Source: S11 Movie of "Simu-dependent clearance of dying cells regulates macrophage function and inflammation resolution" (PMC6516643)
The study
The authors film macrophages in living Drosophila embryos, manipulating apoptosis and the apoptotic cell clearance receptor Simu, and examine macrophage migration and behaviour at laser wounds.

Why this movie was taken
It images macrophages and apoptotic cells together in a stage 15 simu mutant embryo, laser-wounded at the ventral midline; a control embryo is in a separate movie. Ventral view, projected z-stacks. Left panel: macrophages (srp-3x-mCherry). Middle: GC3ai, a caspase-activated GFP expressed ubiquitously, marking apoptotic cells and their fragments. Right: merge, macrophages purple and GC3ai green, with coloured dots/tracks for followed macrophages in the first half. The asterisk marks the wound position. The first half shows the whole field, starting with a frame labelled pre-wound; the second half replays the boxed region enlarged, with the word 'wound' at the right edge showing the wound side. The last frame is labelled 60 min; the methods give one stack every 2 min for 1 hour. Scale bar 20 µm.

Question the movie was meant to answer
How do macrophages in a simu mutant behave after a wound, and how does this relate, if at all, to the GC3ai-labelled material around them?

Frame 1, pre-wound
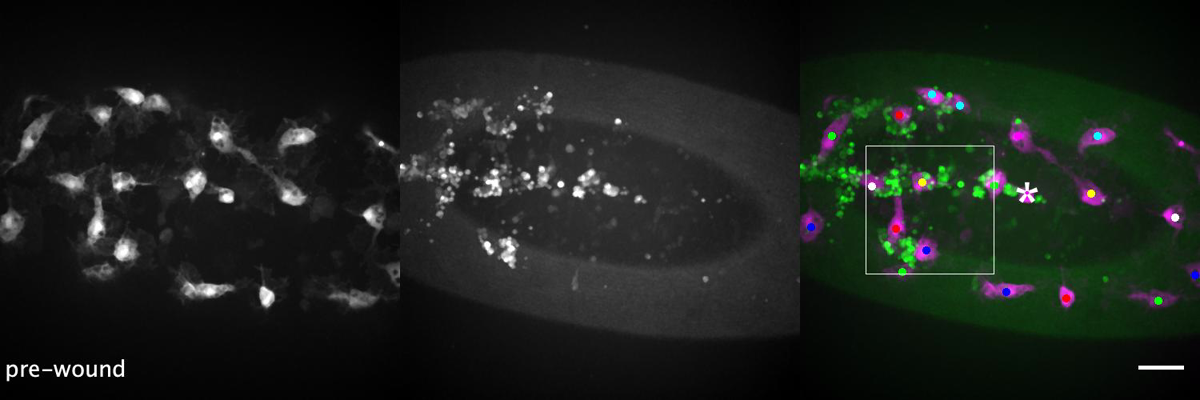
Drosophila macrophages (hemocytes) patrol the space beneath the ventral epidermis and along the nerve cord, crawling on actin-rich lamellipodia and engulfing cells that die during development. Simu, a phosphatidylserine-binding receptor on their surface, normally helps them capture apoptotic cells (PMC5742343). Without it, in other work, corpses accumulate uncleared. Wounded epithelium in these embryos is known to release hydrogen peroxide, which helps draw macrophages in (PMC3629559). The experiment asks whether macrophages facing a backlog of corpses still reach a wound and stay there, or whether dying cells compete for their attention.

Before wounding, the macrophages are dispersed along the midline and the two flanks, many with fine protrusions or long processes, as expected of patrolling cells. GC3ai reports abundant caspase-activated material, in beaded clusters along the midline and in lateral patches, but sparse beyond the planned wound site. Most of it lies outside macrophage bodies: only about a fifth of the GC3ai area overlaps them, against roughly three quarters in the companion control embryo, where it sits mainly inside vacuoles. That fits poor clearance. Several macrophages sit against or over these clusters; a projection cannot separate contact from engulfment. Dark vacuoles in some cell bodies are probably phagosomes, suggesting that uptake is not wholly abolished. Macrophages thus stand on both sides of the future wound, some beside corpses and others with little debris nearby.

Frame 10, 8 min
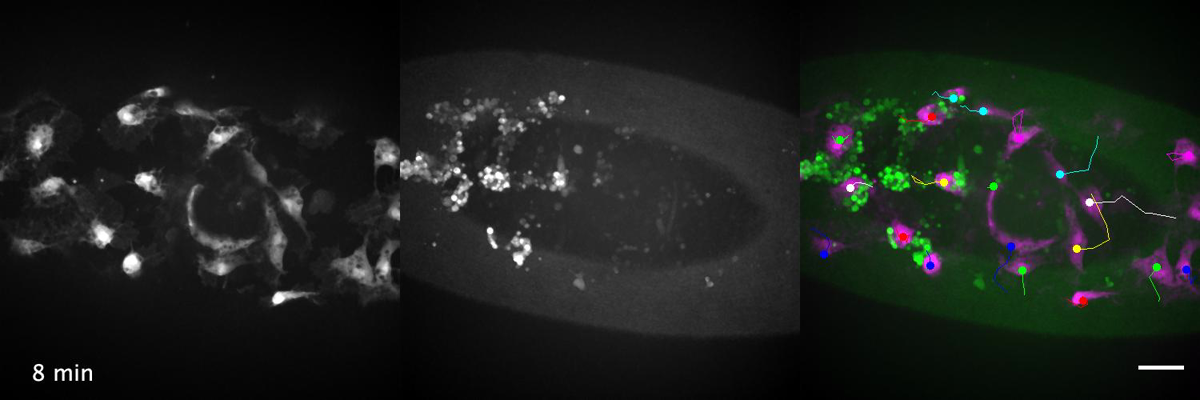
The wound has begun recruiting macrophages within minutes, but unevenly. Macrophages from the corpse-poor side travel toward it at about 2–3 µm/min, and by 8 min several line its margin. One neighbour on the flank already curves an arm along the edge in the first post-wound stack, then spreads into a thin crescent, probably by extending lamellipodia along damaged cells and debris. Such speed fits a rapidly diffusing cue like hydrogen peroxide acting on cells already in place.

On the corpse-rich side the response is mixed. One midline cell moves about 15 µm toward the wound by 8 min, and a few flank cells several micrometres; since the GC3ai field itself shifts about 3 µm the same way, the smaller moves are partly tissue movement. Other cells beside clusters hardly approach, and one drifts away. Corpse contact may compete with the wound cue, though distance or reduced motility could also explain this. Vacuolated macrophages reach the margin too, so internal cargo alone does not immobilise them.

The two macrophages nearest the target, and much of the GC3ai debris beside them, are already dark or gone in the first post-wound stack, probably ablated, bleached or displaced by the laser rather than cleared.

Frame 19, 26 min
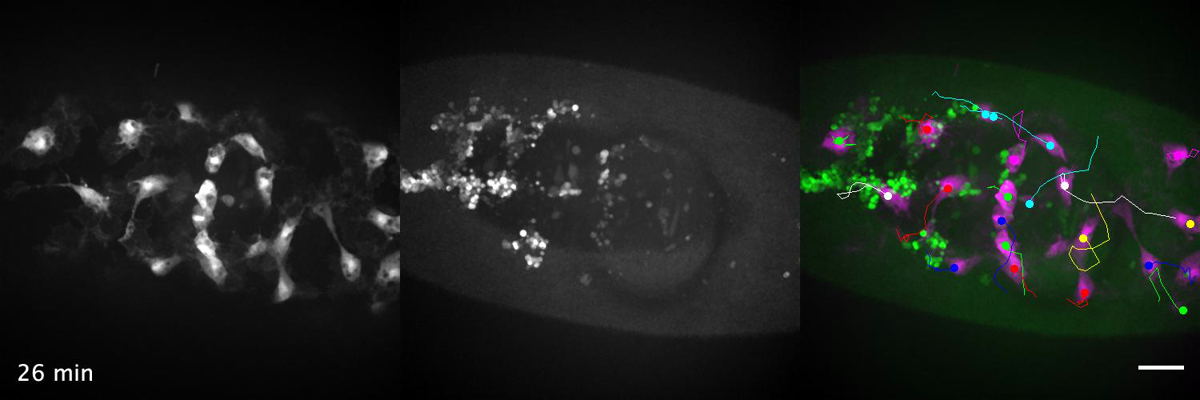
The wound is now drawing in macrophages from the corpse-rich side too, later than the close neighbours. The tracked midline macrophage leaves its GC3ai cluster, meets the cells at the margin by about 16 min and settles among them by 20–22 min, keeping about 2 µm/min on the way; a flank cell crawls in around the edge. This weakens the idea that corpse contact simply immobilises them. Others are only partly released: one stretches toward the wound while its tail stays near a cluster, and at least two farther back barely move.

At the margin, the thin crescent draws in from about 10 min and is compact by 14 min, and macrophages pack into a column of compact, vacuolated cells, probably shifting from spreading to engulfing. GC3ai puncta strengthen along this column, suggesting ingested wound debris, though carried cargo or local caspase activation could also explain them. One tracked cell inside the wound becomes small, round and dim, so it may be dying or moving deeper. Another, on the far side, loops back near the edge. The main corpse clusters persist, showing little net clearance.

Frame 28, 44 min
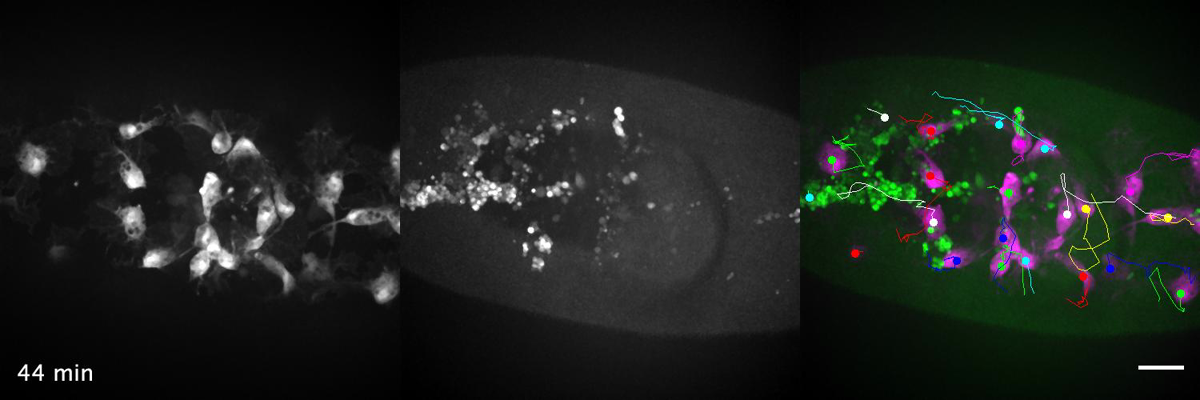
The wound now holds its first arrivals while still drawing in a second, slower wave. Close-range macrophages stop travelling and pack together: far-side cells meet at the edge by about 32–34 min, and another, first distinct just below the column at 30 min, joins a tight cluster there. Farther out, one macrophage moves inward, and a vacuolated neighbour extends a long process toward the wound but stays well short.

Corpse-side responses remain mixed. One midline cell gains about 14 µm on the wound between 26 and 30 min, then slows and swings off toward the flank debris; the stretched cell rounds up and slips back, and cells against the flank and lateral clusters hardly move. This fits a weakening cue, competition from corpses, or both.

The dim round cell's track ends after 30 min, and small macrophage-marked fragments later lie inside the wound, making death likelier. Bright GC3ai beads at the upper margin shift outward with an adjacent macrophage, which probably carries or tethers them. The main corpse clusters still persist.

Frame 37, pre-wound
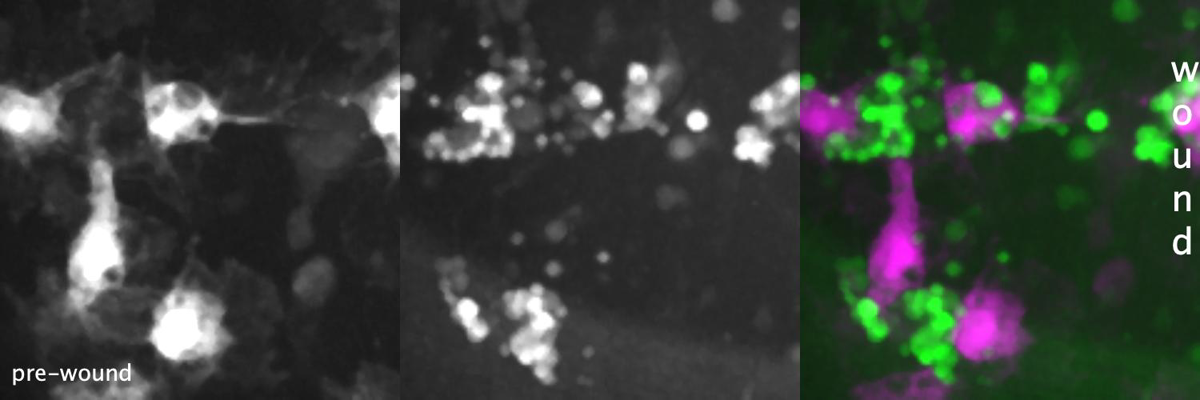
Late in the hour, the wound keeps its macrophages, but recruitment from the corpse-rich side stalls. From 44 to 58 min, far-side macrophages lengthen into a strand along the margin, while the tight cluster at its lower edge spreads and leaves one round cell behind. They are probably reshaping to contact damaged tissue. Macrophage-marked fragments inside the wound disappear abruptly between 54 and 56 min, and the margin column thins, but the imaged depth shifts across the whole field in that same step, so this is weak evidence for engulfment or departure.

On the corpse side, one tracked cell moves back from the wound between 46 and 54 min, while a vacuolated neighbour stretches but stays put. This fits a fading wound cue or competing corpse contacts.

The replay returns to the pre-wound state nearer those contacts. Elongated and rounded macrophages abut GC3ai clusters, and one vacuolated cell overlaps GC3ai-positive material, strengthening the case for residual uptake. Its process already points toward the future wound, so that orientation alone cannot signify a wound response.

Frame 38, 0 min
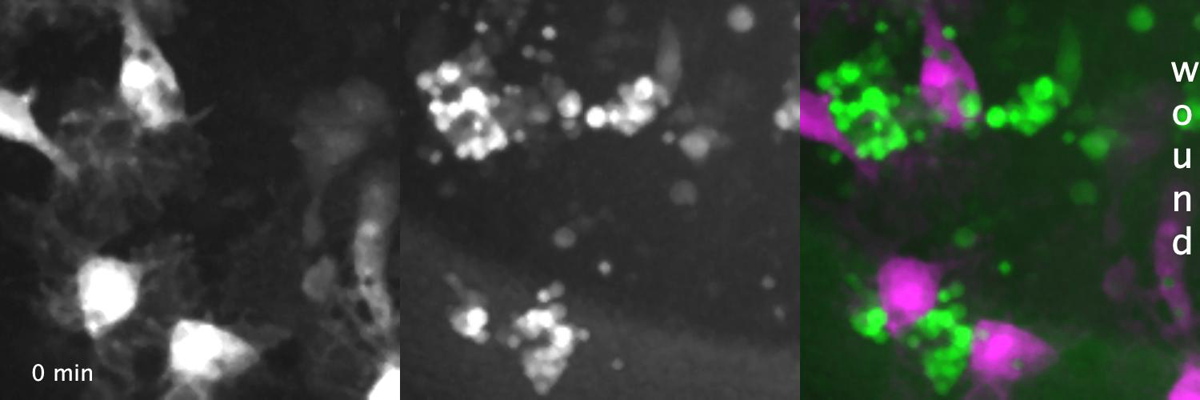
By the first post-wound stack, the corpse-associated macrophages have reshaped rather than moved together toward the wound. The vacuolated midline macrophage withdraws its wound-pointing process and elongates across the midline, while its neighbour extends a thick arm obliquely past the GC3ai cluster. Faint, ruffled sheets, probably lamellipodia, spread between them, so nearby corpses have not shut down their protrusive machinery. On the flank, one macrophage retracts its long process and rounds up against the debris; the next becomes wedge-shaped with its tip toward the wound, possibly an early response. The delay around wounding is not shown, so ordinary patrolling could explain these changes.

The GC3ai clusters shift and compact, but the main ones persist, with no sign of clearance. Nearest the wound, a macrophage and most of its adjacent debris are already gone, again better explained by the laser or displacement than phagocytosis. The dim, vacuolated strip now on that side is part of the flank macrophage seen in the wide view wrapping round the wound margin, so the cell with little debris has responded first.

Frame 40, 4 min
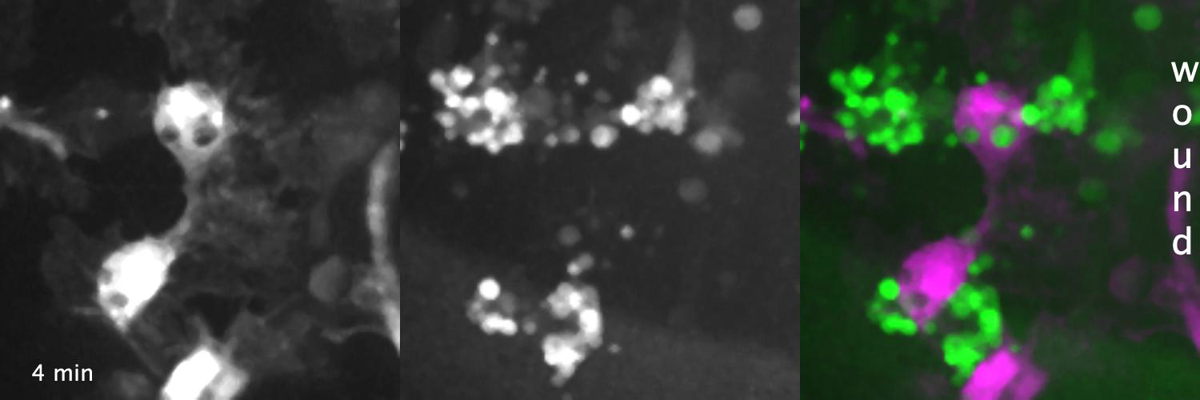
Two corpse-associated macrophages become linked and asymmetric, while their neighbours do not turn toward the wound. The midline cell rounds up and loses its tail, then joins its flank neighbour through a narrow bridge. By 4 min their thin lamellar sheet has withdrawn from the side away from the wound, leaving a smooth, concave edge, but persists on the wound side. This probably reflects contraction on one side with continued actin-driven protrusion on the other; tension along the bridge could produce it as well as a wound cue. Nearby GC3ai debris shifts woundward too, so part of the cell displacement is probably tissue movement.

The other midline cell thins and withdraws its arm, and the wedge-shaped flank cell loses its wound-facing tip by 2 min and moves outward, weakening the case that this tip was a wound response.

One GC3ai particle coincides with a dark vacuole in the rounded midline macrophage and moves with it, good evidence for uptake without Simu. Yet the large clusters remain, so this cell is active while carrying cargo and touching uncleared corpses.

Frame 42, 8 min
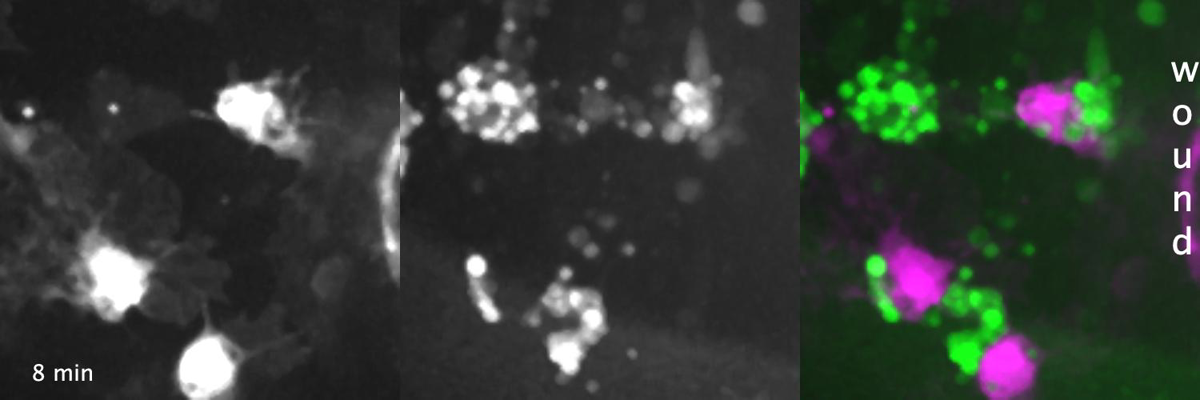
The two macrophages joined by the bridge now separate and behave differently. The vacuolated midline cell crawls woundward, tapering at its front by 6 min and bristling with fine protrusions by 8 min, with a thin fibre trailing behind. The large GC3ai cluster behind it shifts far less, so this is active migration rather than tissue drift. GC3ai particles in its vacuoles travel with it, so ingested cargo does not stop it moving, and it now presses against the next corpse cluster on its path.

The flank macrophage draws the bridge into a beaded thread by 6 min, then retracts it and spreads lamellae mainly away from the wound. Embryonic macrophages are known to repel one another after contact (PMC4398973), so contact inhibition may contribute to both movements, alongside the wound cue.

The neighbouring flank macrophage rounds up beside persistent debris, while a small group of GC3ai fragments becomes strung out along its neighbour's edge, perhaps pulled by it.

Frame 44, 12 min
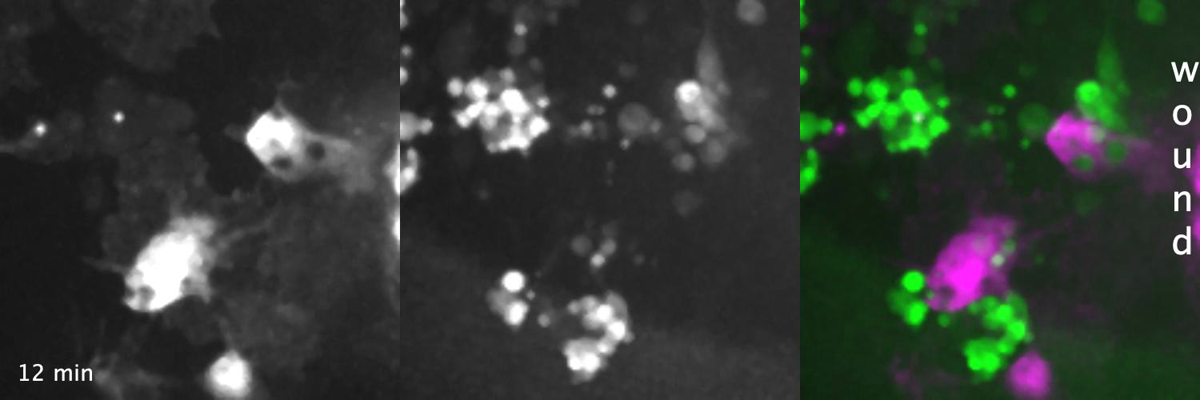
Two corpse-associated macrophages are now migrating toward the wound, so the response has spread beyond the midline cell. That cell slips past the lower side of the next corpse cluster: by 12 min it has fanned a broad lamella woundward, and its trailing fibre, long at 10 min, has shortened to a stub. GC3ai-positive vacuoles travel in its front half, while the cluster's brightest bead stays behind, so it bypasses much of this debris rather than clearing it.

The flank macrophage reverses its earlier outward spreading. It sends thin sheets and fibres woundward by 10 min, then its body lurches forward, leaving a retraction fibre. Contact repulsion may therefore have only delayed it. The GC3ai string at its rear lags and gathers into a clump, probably released from tension, while its front reaches other particles; overlap alone does not show uptake.

The next flank macrophage loses its processes and stays round, shifting only with the adjacent corpses, so its displacement is probably tissue drift. The large clusters persist.

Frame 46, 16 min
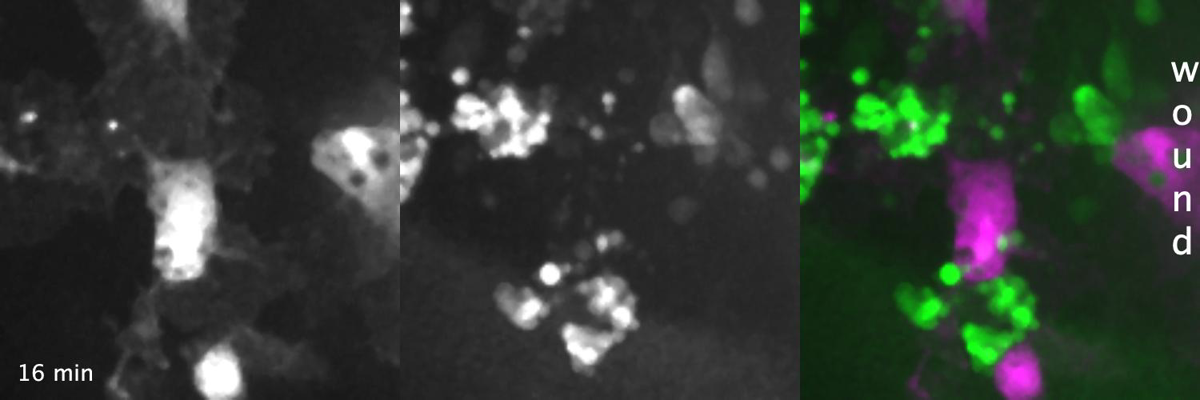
The midline macrophage slides past the corpse cluster on its path and keeps moving toward the wound, so contact with uncleared corpses slows or diverts it at most. It stretches by 14 min, then its rear contracts and its body surges forward by 16 min, with only the rear corner still touching the cluster. Two dim GC3ai particles coincide with its dark vacuoles and advance with it, while the bright cluster stays behind: strong evidence that it carries engulfed cargo without Simu. Their dimness may reflect quenching in acidifying phagosomes.

The flank macrophage swings from its woundward heading to one across the midline. It fans a lamella by 14 min, then elongates that way, keeping only a thin side process toward the wound, perhaps because another guidance cue competes. A bright GC3ai bead follows its rear and separates from its clump, probably tethered to the retraction fibre. Particles that overlapped its vacuoles lag at its side, so uptake here remains unproven.

A macrophage enters from the opposite flank, while the round cell near the corpses stays put.

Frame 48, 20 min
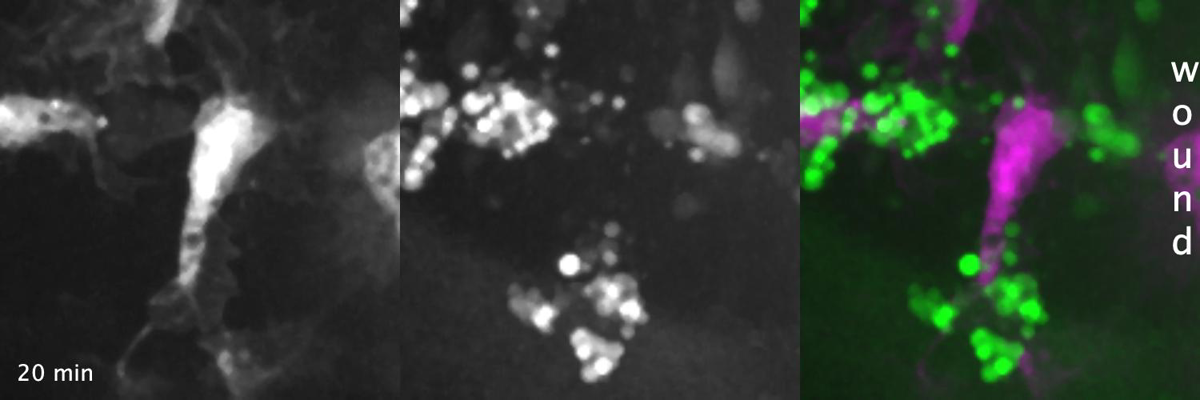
Macrophages along the midline are steering by contact with one another as well as by the wound. The flank cell broadens its front at 18 min and meets a thin process from the opposite-flank macrophage. By 20 min that process is gone, its owner has backed off with ruffled sheets spread, and the flank cell's front has narrowed and tilted woundward. This fits contact repulsion, though the wound cue could also turn it. Its rear stretches into a tail still beside the flank debris. A dark vacuole there lacks clear GC3ai, while nearby particles lag outside, so uptake in this cell stays unproven.

The vacuolated midline macrophage pauses, then moves almost out of view toward the wound. Its neighbouring GC3ai cluster stretches after it at 18 min and recoils as the cell pulls free by 20 min, suggesting that the two were mechanically linked. Behind, another vacuolated macrophage advances through corpses. The round flank cell loses its bright body almost on the spot, leaving thin sheets and fibres beside the debris; it has probably flattened or dropped below the imaged depth rather than travelled away. The large clusters persist.

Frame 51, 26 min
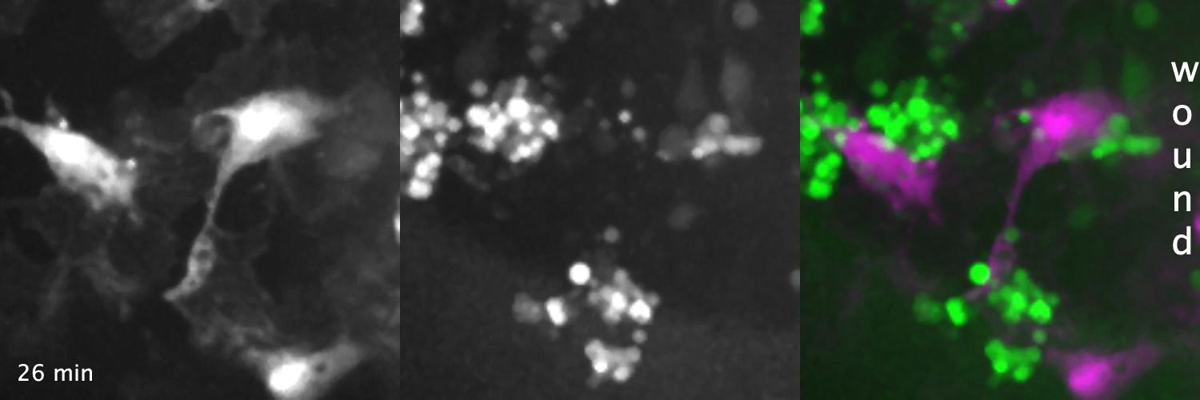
The flank macrophage turns toward the wound, although its rear has not let go of the debris. Its front points across the midline at 22 min, swings woundward by 24 min, and by 26 min overlaps the next GC3ai cluster. Its body advances while the tail thins into a strand, with a vacuole-bearing swelling still beside the flank debris, so slow rear release probably limits its speed. The cluster ahead stretches woundward as the front arrives, probably pushed or dragged. The turn fits the wound cue, but attraction to that cluster lies on the same heading. A loop at the rear of the body could be a phagocytic cup or folded membrane; overlap does not prove uptake.

The vacuolated macrophage behind turns obliquely off the midline and emerges from the corpses, with a ruffled front and tapered rear. Contact with corpses therefore does not hold it, but its heading is only partly woundward. Beyond the flank debris the round macrophage brightens again by 26 min, now elongated toward the wound side; it had only dimmed near this spot. The large clusters remain uncleared.

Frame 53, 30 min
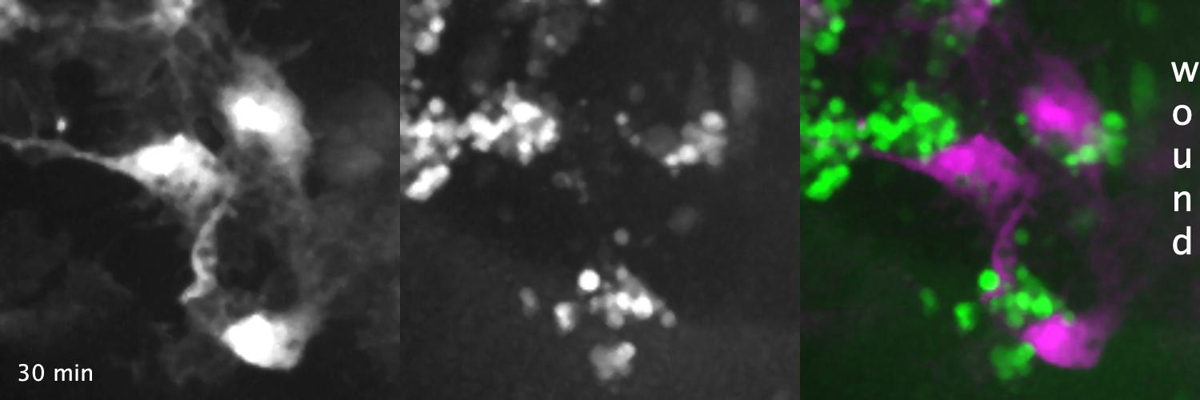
Contact between macrophages now seems to reshape their response to the wound. The vacuolated macrophage coming from behind moves fastest. At 28 min it sends one process to the flank macrophage and another toward that cell's tail. By 30 min it has drawn in the second, and its body has surged woundward, trailing a long fibre. The GC3ai cluster beside it barely shifts, so this is active migration past corpses, not clearance.

The flank macrophage stalls and edges back, replacing its pointed front with a broad lamella. This fits contact repulsion or a tether to corpses. The cluster at its front recoils with it, suggesting a mechanical link. Its tail, plainly joined to its body at 28 min, meets the vacuolated cell's front by 30 min, where its own link can no longer be resolved; the vacuole-bearing end stays by the flank debris.

The bright macrophage beyond that debris also retracts its wound-facing tip and shifts against the corpses, possibly attracted to them. The large clusters persist.

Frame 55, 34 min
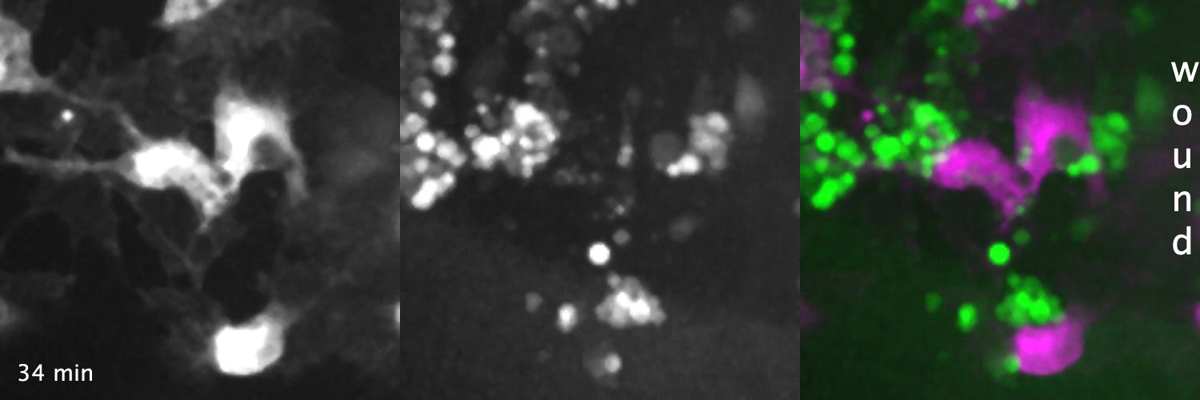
The two leading macrophages have stopped advancing and hold contact, so repulsion is not separating them here. The vacuolated cell tapers toward the flank macrophage's descending process by 32 min, and their tips meet in a V. The vacuole-bearing tail end rounds up beneath that junction, then merges into it by 34 min; it was probably reeled in by the flank cell, though its partner may have taken it up. A bright GC3ai bead beside it shifts toward the junction while a neighbouring bead stays put, suggesting a tether.

The flank macrophage bends around a dim, round GC3ai body that matches a hollow at its edge and barely moves. This could be an early phagocytic cup, or simply a cell moulded round a corpse in its way; uptake is not shown.

The macrophage beyond the flank debris rounds up and drifts slightly from the wound side. The large clusters persist.

